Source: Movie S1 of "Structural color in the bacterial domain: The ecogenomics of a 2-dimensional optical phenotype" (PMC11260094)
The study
The authors collect bacterial strains with and without structural color (color from light interacting with ordered cell packing), compare their genomes, build a sequence-based classifier for the trait, and examine colonies optically.

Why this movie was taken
It shows live behaviour of one structurally colored strain, Cellulophaga lytica HM-52, a marine gliding bacterium of the Flavobacteriia. Cells grow on RMAR (rich marine) agar without peptone, 1% w/v agar; standard RMAR contains the dark dye nigrosine for optical contrast. The view is the colony edge, by reflectance microscopy with side illumination from a white LED. No stain or fluorescent reporter is mentioned: color is reflected light. In C. lytica, earlier work explained structural color by cells packed in a periodic hexagonal lattice; the color seen depends on the angle of view. Single panel. The movie covers 6.5 h in 22 frames (about 18 to 19 min apart if evenly spaced; interval not stated). No clock is printed. Scale bar 500 µm.

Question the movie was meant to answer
How does structural color at the colony edge behave over several hours, in position, extent, hue and brightness?

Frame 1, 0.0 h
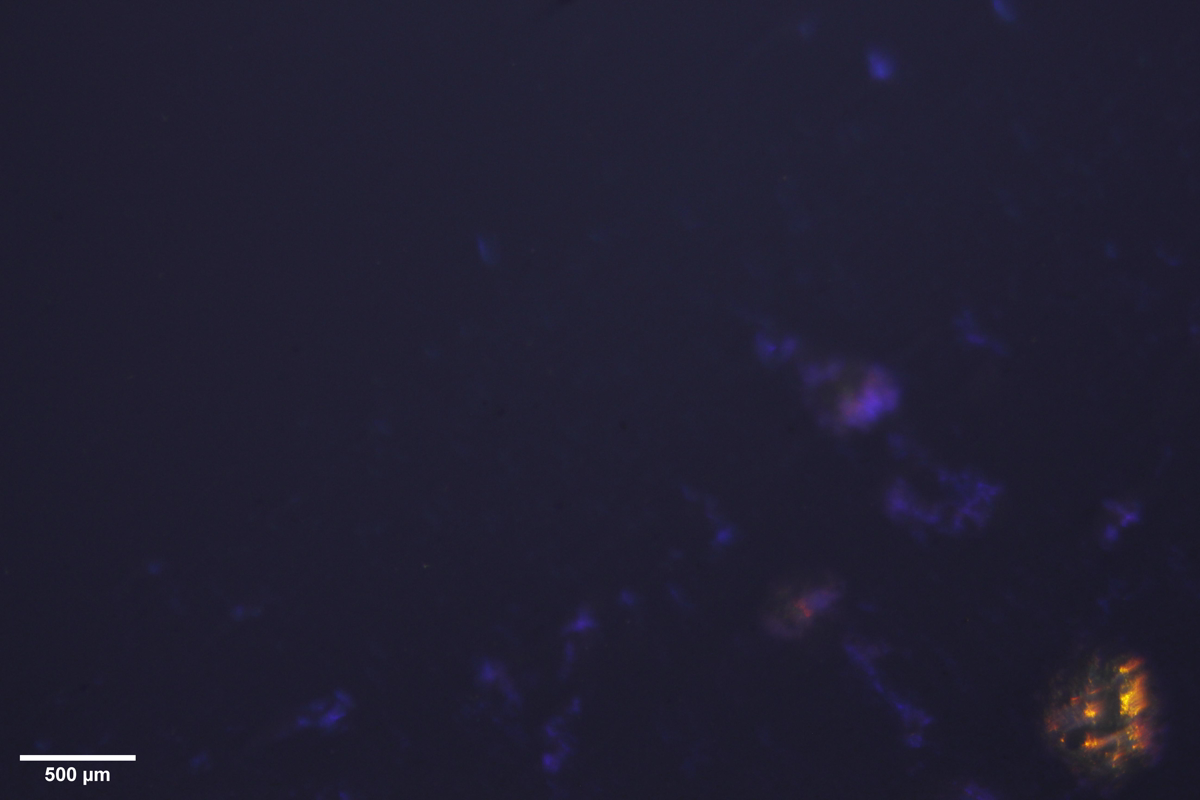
The system is a thin sheet of *Cellulophaga lytica*, rod-shaped marine bacteria that crawl over agar by gliding, without flagella. In earlier work on this species, the colour came from packing rather than pigment: rods aligned side by side in a hexagonal lattice reflect light (PMC4730217), and spacing, tilt and viewing angle set the wavelength returned. A patch shines only where many cells share that order and face the light suitably, so the movie will probe whether order at the colony edge spreads, shifts or dissolves as cells glide and divide.

At the start, strong order is sparse and local. One patch about 500 µm across, far larger than any single cell, reflects strongly at long wavelengths. It is broken into bright blocks separated by dark gaps, suggesting several lattice domains with different orientations. Two weaker patches mix long and short wavelengths, while thin, branching strands and small clusters return only faint short-wavelength light. These differences probably reflect lattice spacing or tilt, which one view cannot separate.

The dark field is not all alike. Around the patches lie very faint short-wavelength specks, probably small groups of aligned cells in a thin layer. They give out along a ragged limit roughly 1.5 mm outward of the upper mixed patch, and beyond it nothing reflects. This is probably close to the colony's leading edge, though a layer too thin or too disordered to reflect could extend farther, so the colour marks visible order rather than the colony's full extent.

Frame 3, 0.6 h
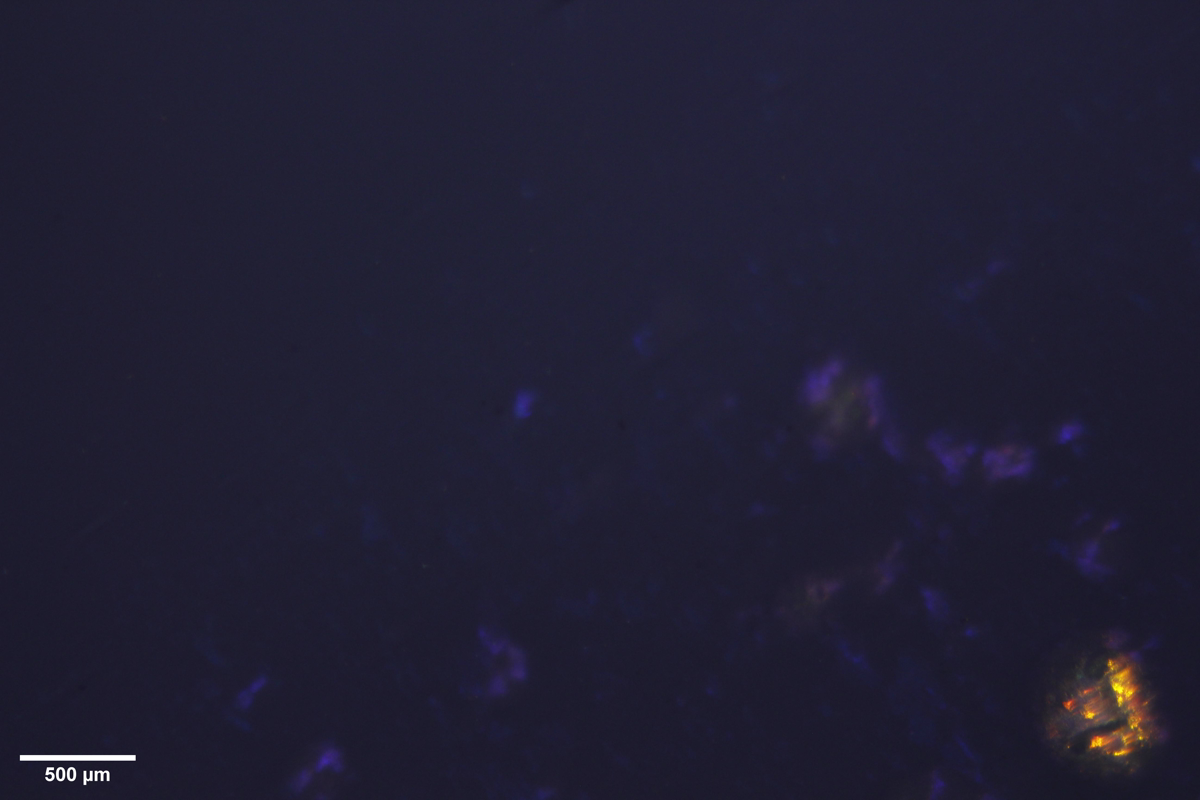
The ordered patches are turning over at very different rates. The weak short-wavelength strands and clusters are short-lived: within about 18 min many fade while others light up in formerly dark places, so most cannot be followed individually. The looping strand between the larger patches gives way to compact clumps, and the upper mixed patch loses its bright core, leaving two short-wavelength lobes around a dim centre. This is probably too fast for growth alone. Gliding cells are probably joining, leaving or re-tilting small lattices, and some dark areas may already hold cells that become visible once aligned.

The large long-wavelength patch instead stays in place and keeps roughly its size, yet its bright blocks shift and merge and its dark gaps change shape. Its order is therefore maintained while its domains are remodelled, perhaps because a thicker or denser cell layer holds alignment better. There is no clear net advance of colour so far.

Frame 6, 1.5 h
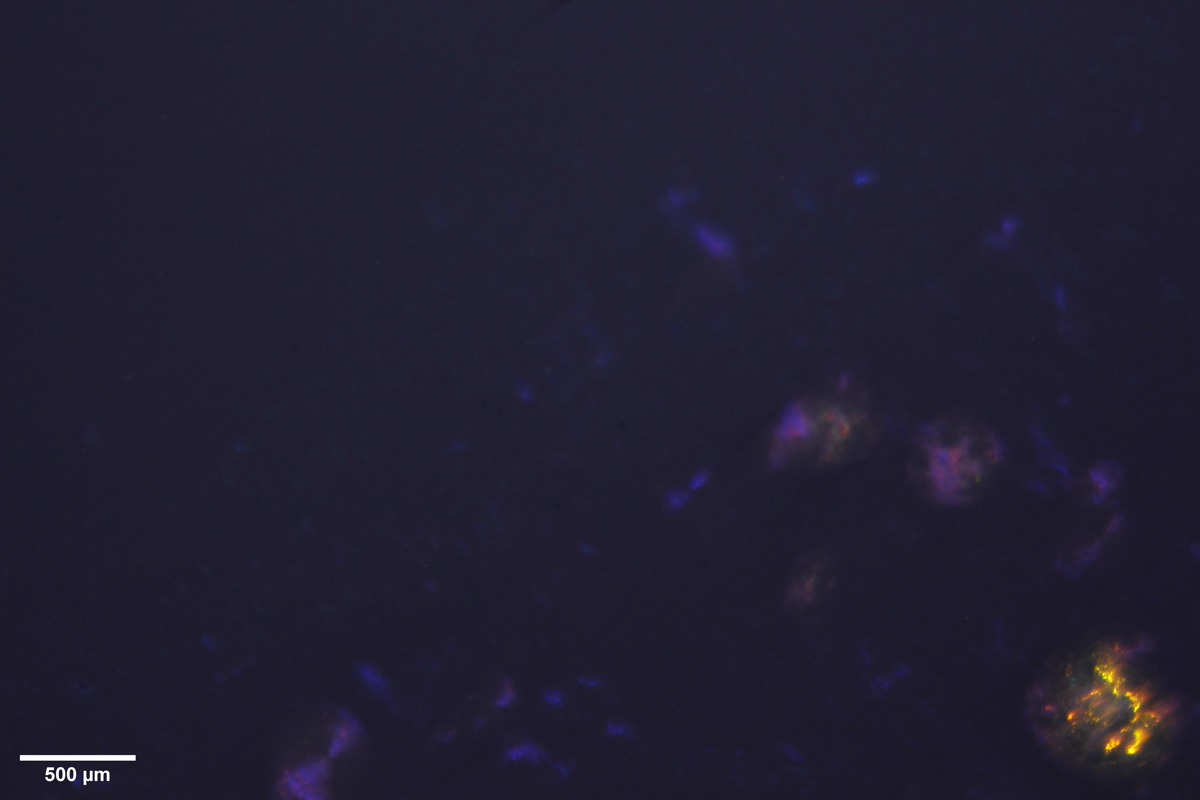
Some of the small lattices are now consolidating instead of dissolving. The two short-wavelength clumps between the larger patches came together within about 18 min, then widened into one rounded patch roughly 400 µm across, with longer-wavelength light threaded through it. A separate short-wavelength cluster appeared beside the upper mixed patch and now adjoins its flank, while the patch's dim core regained long-wavelength specks. So not all the weak clumps are short-lived. Gliding cells are probably being recruited, or neighbours are falling into alignment. Stacking could then lengthen the wavelength: in another *C. lytica* strain, a first layer that did not shine came before the glitter, and several layers seemed needed for its long-wavelength light (PMC3531331).

The patch at the lower edge of the view hints at how cells are arranged inside. As it enlarges, its light forms two opposite wedges that meet at the centre of a faint round disc. Rods curving around a centre would look like this under one fixed lamp, because only two sectors face it at the right angle. Vortex patterns are known at the colony edge of another gliding flavobacterium (PMC12758843), but no rotation can be seen here.

The large patch remains anchored but gains a faint fringe, reaching about 600 µm across, as its bright domains thin into a branching network. Elsewhere, isolated clusters still come and go, including beyond the upper patch, and the outer limit of the faint specks has not moved clearly.

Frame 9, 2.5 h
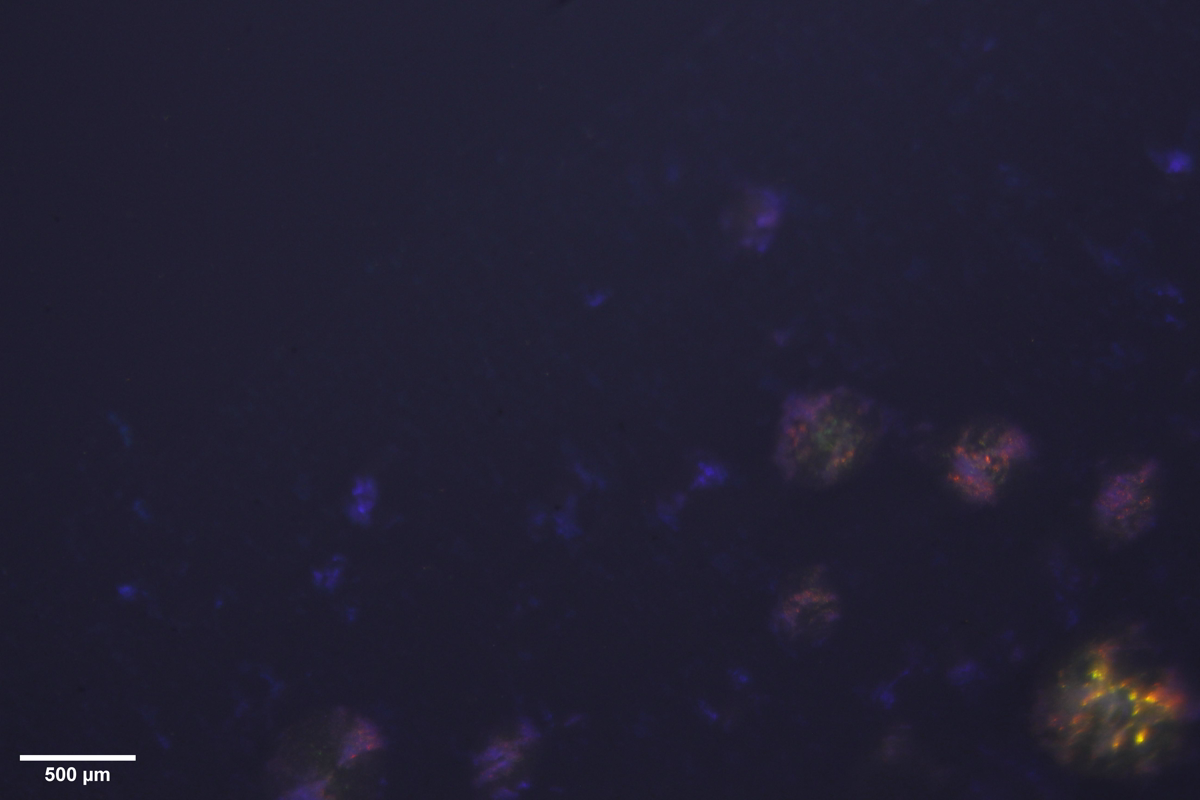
Consolidation is now a repeated pattern: several separate clusters mature into rounded patches. Beside the large patch, a small short-wavelength cluster grew over about an hour to roughly 300 µm across, and long-wavelength light came to match its short-wavelength light only after it had widened. Scattered clumps near the lower edge gathered into one patch, and another formed beyond the upper patch, whose two lobes have joined around a faint mid-wavelength core. Growth before colour lengthening fits cells being recruited first, then spacing or tilt changing as they stack; doming alone could also present new tilts.

The large, oldest patch stays in place, and its haze should not be read as order breaking up. The plane of focus changed between 1.9 and 2.2 h, so this patch blurred just as its neighbours sharpened, and some of their finer specks come from focus too. The opposite responses do suggest that its reflecting cells lie at a different height, as expected if it is a thicker mound. Its light has also moved slightly from long toward mid wavelengths, and its outline is a little wider.

At the outer limit, faint short-wavelength foci now lie a few hundred micrometres farther into the dark field than at 1.5 h. Visible order is therefore beginning to spread outward, by scattered new foci rather than as a solid band, probably as gliding cells extend the thin layer or align within it.

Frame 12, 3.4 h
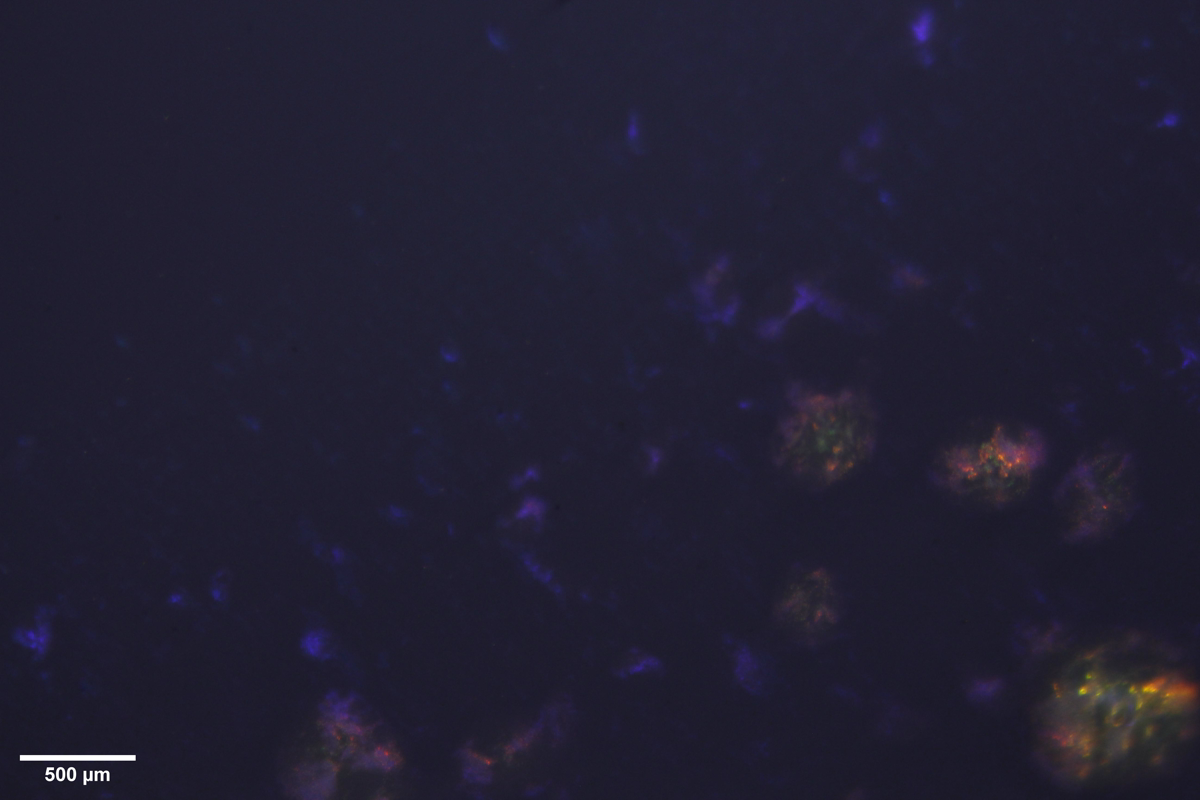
The sheet now contains two populations: mature patches that hold position and a restless background of small lattices. The mature patches age differently. The merged patch stretches from about 440 to 540 µm long and its specks brighten, so order there is still being built. Its neighbour beside the large patch and the small patch below dim, and the upper mixed patch loses much of its short-wavelength rim. Their cells are probably disordering, re-tilting or stacking; dimming alone does not mean they left. In the large patch, the bright spots gather into one band while the rest softens.

Size alone does not secure a young cluster. The short-wavelength patch beyond the upper one broke into a ring of fragments within about 40 min. A compact cluster roughly 200 µm across also appeared and vanished between successive frames. Nearby, though, a branched cluster persisted for over half an hour. Its two lobes meet at a narrow waist, on nearly the same axis as the earlier wedges in the lower patch. That shared axis fits curved rods lit by one fixed lamp.

The outer limit of short-wavelength foci has moved about 0.4 to 0.8 mm outward since 2.5 h. Gliding cells are probably carrying the thin layer outward, or aligning in a layer that was already there but did not reflect. The foci change from frame to frame, so this is a sparse, advancing zone rather than a continuous band of colour.

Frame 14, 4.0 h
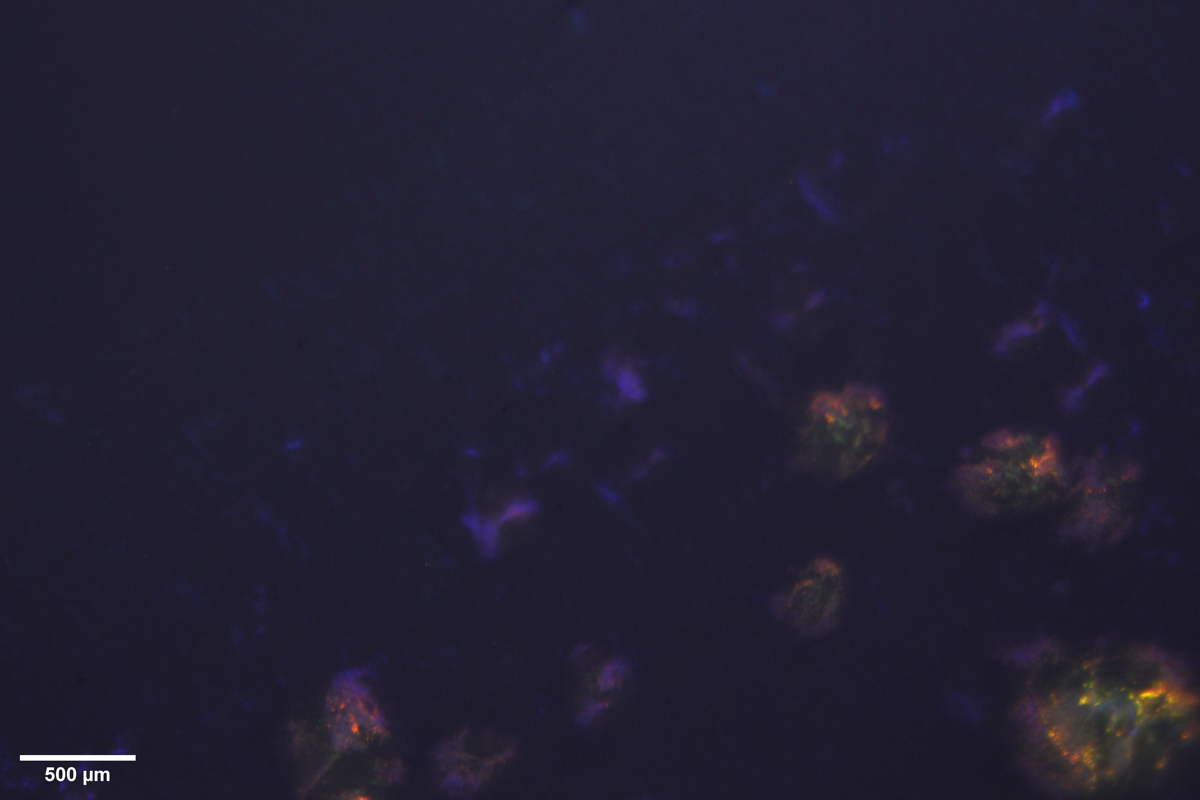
The mature patches are rebuilding their order while staying largely in place. In the upper mixed patch, the merged patch and the small patch below them, long-wavelength light gathers along the same flank, the one facing the sparse field, with mid-wavelength light behind it. Such shared polarity is easier to explain by domed surfaces tilting cells alike toward the fixed side light than by matching changes in lattice spacing. The small patch therefore regains brightness, showing that its earlier dimming was reversible, whereas the merged patch's neighbour stays faint as the two come into contact.

The large patch widens beyond 700 µm, probably as more cells align in its fringe. Its bright band looks more scattered, but focus shifted slightly in the last 18 min, so that part of the change is uncertain.

Outside, the brightest foci pull back from the farthest dark areas while very faint specks still reach almost as far as at 3.4 h, so the layer has probably stayed while its order flickers. The branched cluster has largely faded. Closer to the patches, a streak broadened into a V-shaped cluster about 300 µm across, made of two short-wavelength lobes joined at a waist. A dim disc with two similar lobes is forming near the lower patches. Both suggest continued recruitment or alignment, probably in young patches where rods curve around a centre.

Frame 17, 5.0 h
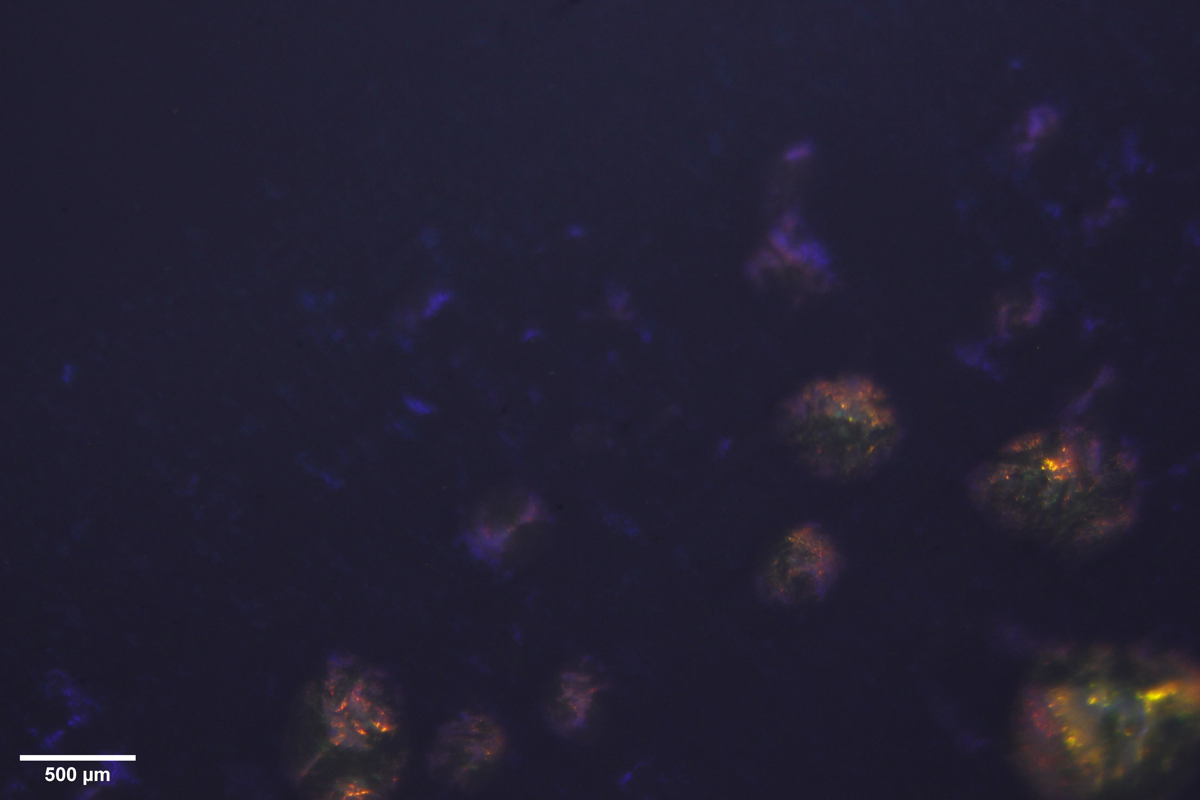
Neighbouring lattices are joining, and the mature patches are enlarging. The merged patch and its faint neighbour now form one mass about 700 µm across. Its brightest domains, near their junction, have shifted from long toward mid wavelengths. The upper mixed patch expands from about 400 to 500 µm, and similar specks appear behind its long-wavelength flank. Both increasingly resemble the large patch, where mid-wavelength domains broaden inside a long-wavelength fringe. This may be a shared maturation path, with tighter packing or a new tilt as mounds build; one view cannot separate these.

The small patch below the upper one shifts about 150 µm in an hour toward the sparse field, so mature patches are not all anchored. Its cells may be moving together, or aligning ahead while disordering behind. In other *C. lytica*, glitter centres kept their colour while moving rapidly (PMC3531331), so joint movement is plausible.

Recruitment or realignment continues outside: a faint clump beyond the upper patch loosens, then re-forms as a cluster about 350 µm across. The V-shaped cluster dims but does not disperse; it is now a faint round disc crossed by a waisted short-wavelength band. Another loose cluster persists far out near the lower edge. The limit of faint foci has moved outward again, by about 0.3 to 0.6 mm since 4.0 h, still as scattered foci rather than a solid band.

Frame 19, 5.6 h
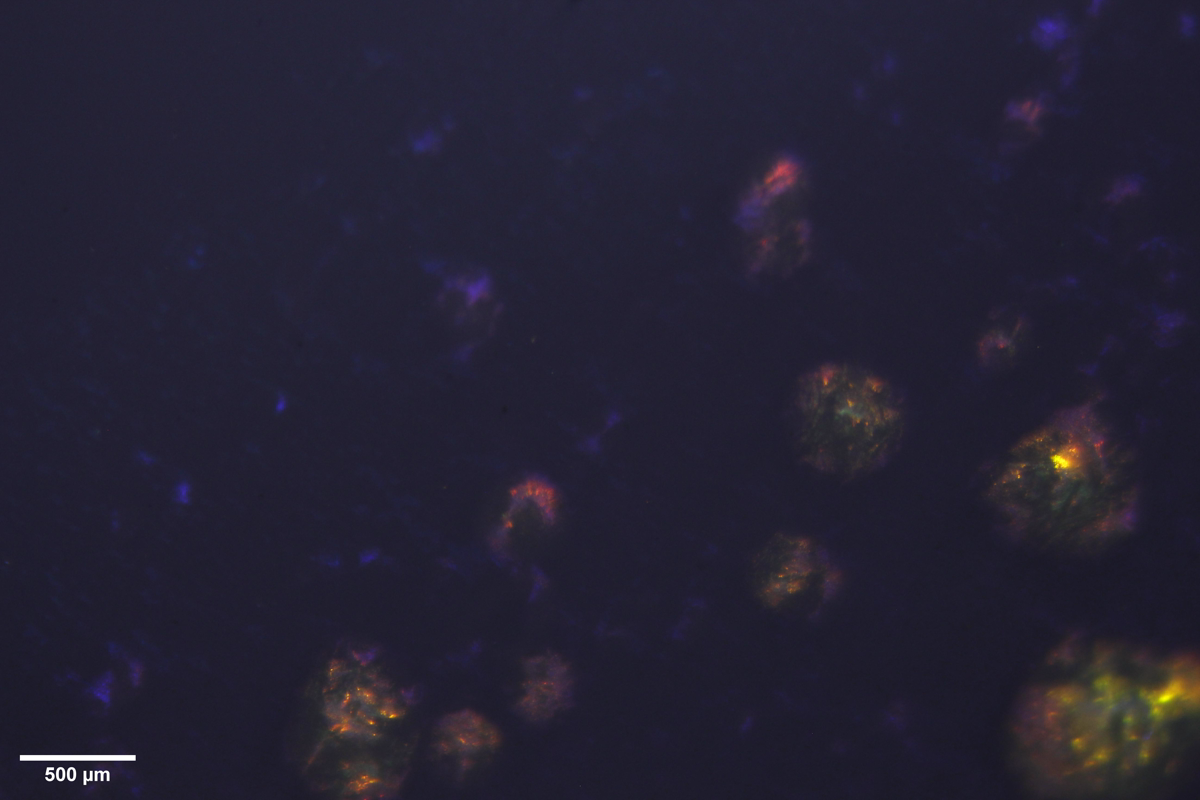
Two young clusters are now shifting from short to long wavelengths without widening. Beyond the upper patch, a streak thickens and lengthens its wavelength at its outer end while the adjoining clump loosens. Closer to the lower patches, the former V-shaped cluster shines as an arc along the rim of its disc, about 300 µm across, and its long-wavelength light appears mostly in the last 18 min. Both had widened at short wavelengths before this change, so growth before colour lengthening holds for them too. Each shines most strongly on the flank facing the sparse field, as expected if cells pile into small domes that meet the side light alike, though wider lattice spacing remains possible. The sparse side of the field also brightened slightly in the last 18 min, so a small lighting change may contribute.

Older patches are redistributing their order. The upper patch keeps its size, but its long-wavelength flank breaks into specks, with the same caution. The merged mass brightens at its junction and incorporates a neighbouring strand as a pointed lobe, while mid-wavelength domains spread through the large patch. A small lower patch shifts about 150 µm sideways, a second case of ordered regions relocating, by joint gliding or realignment.

The zone of young patches is following the outermost foci. A new short-wavelength cluster about 300 µm across has gathered roughly 1.5 mm outward of the upper patch, where the outermost specks lay at the start, while faint foci have moved another 0.2 to 0.5 mm beyond.

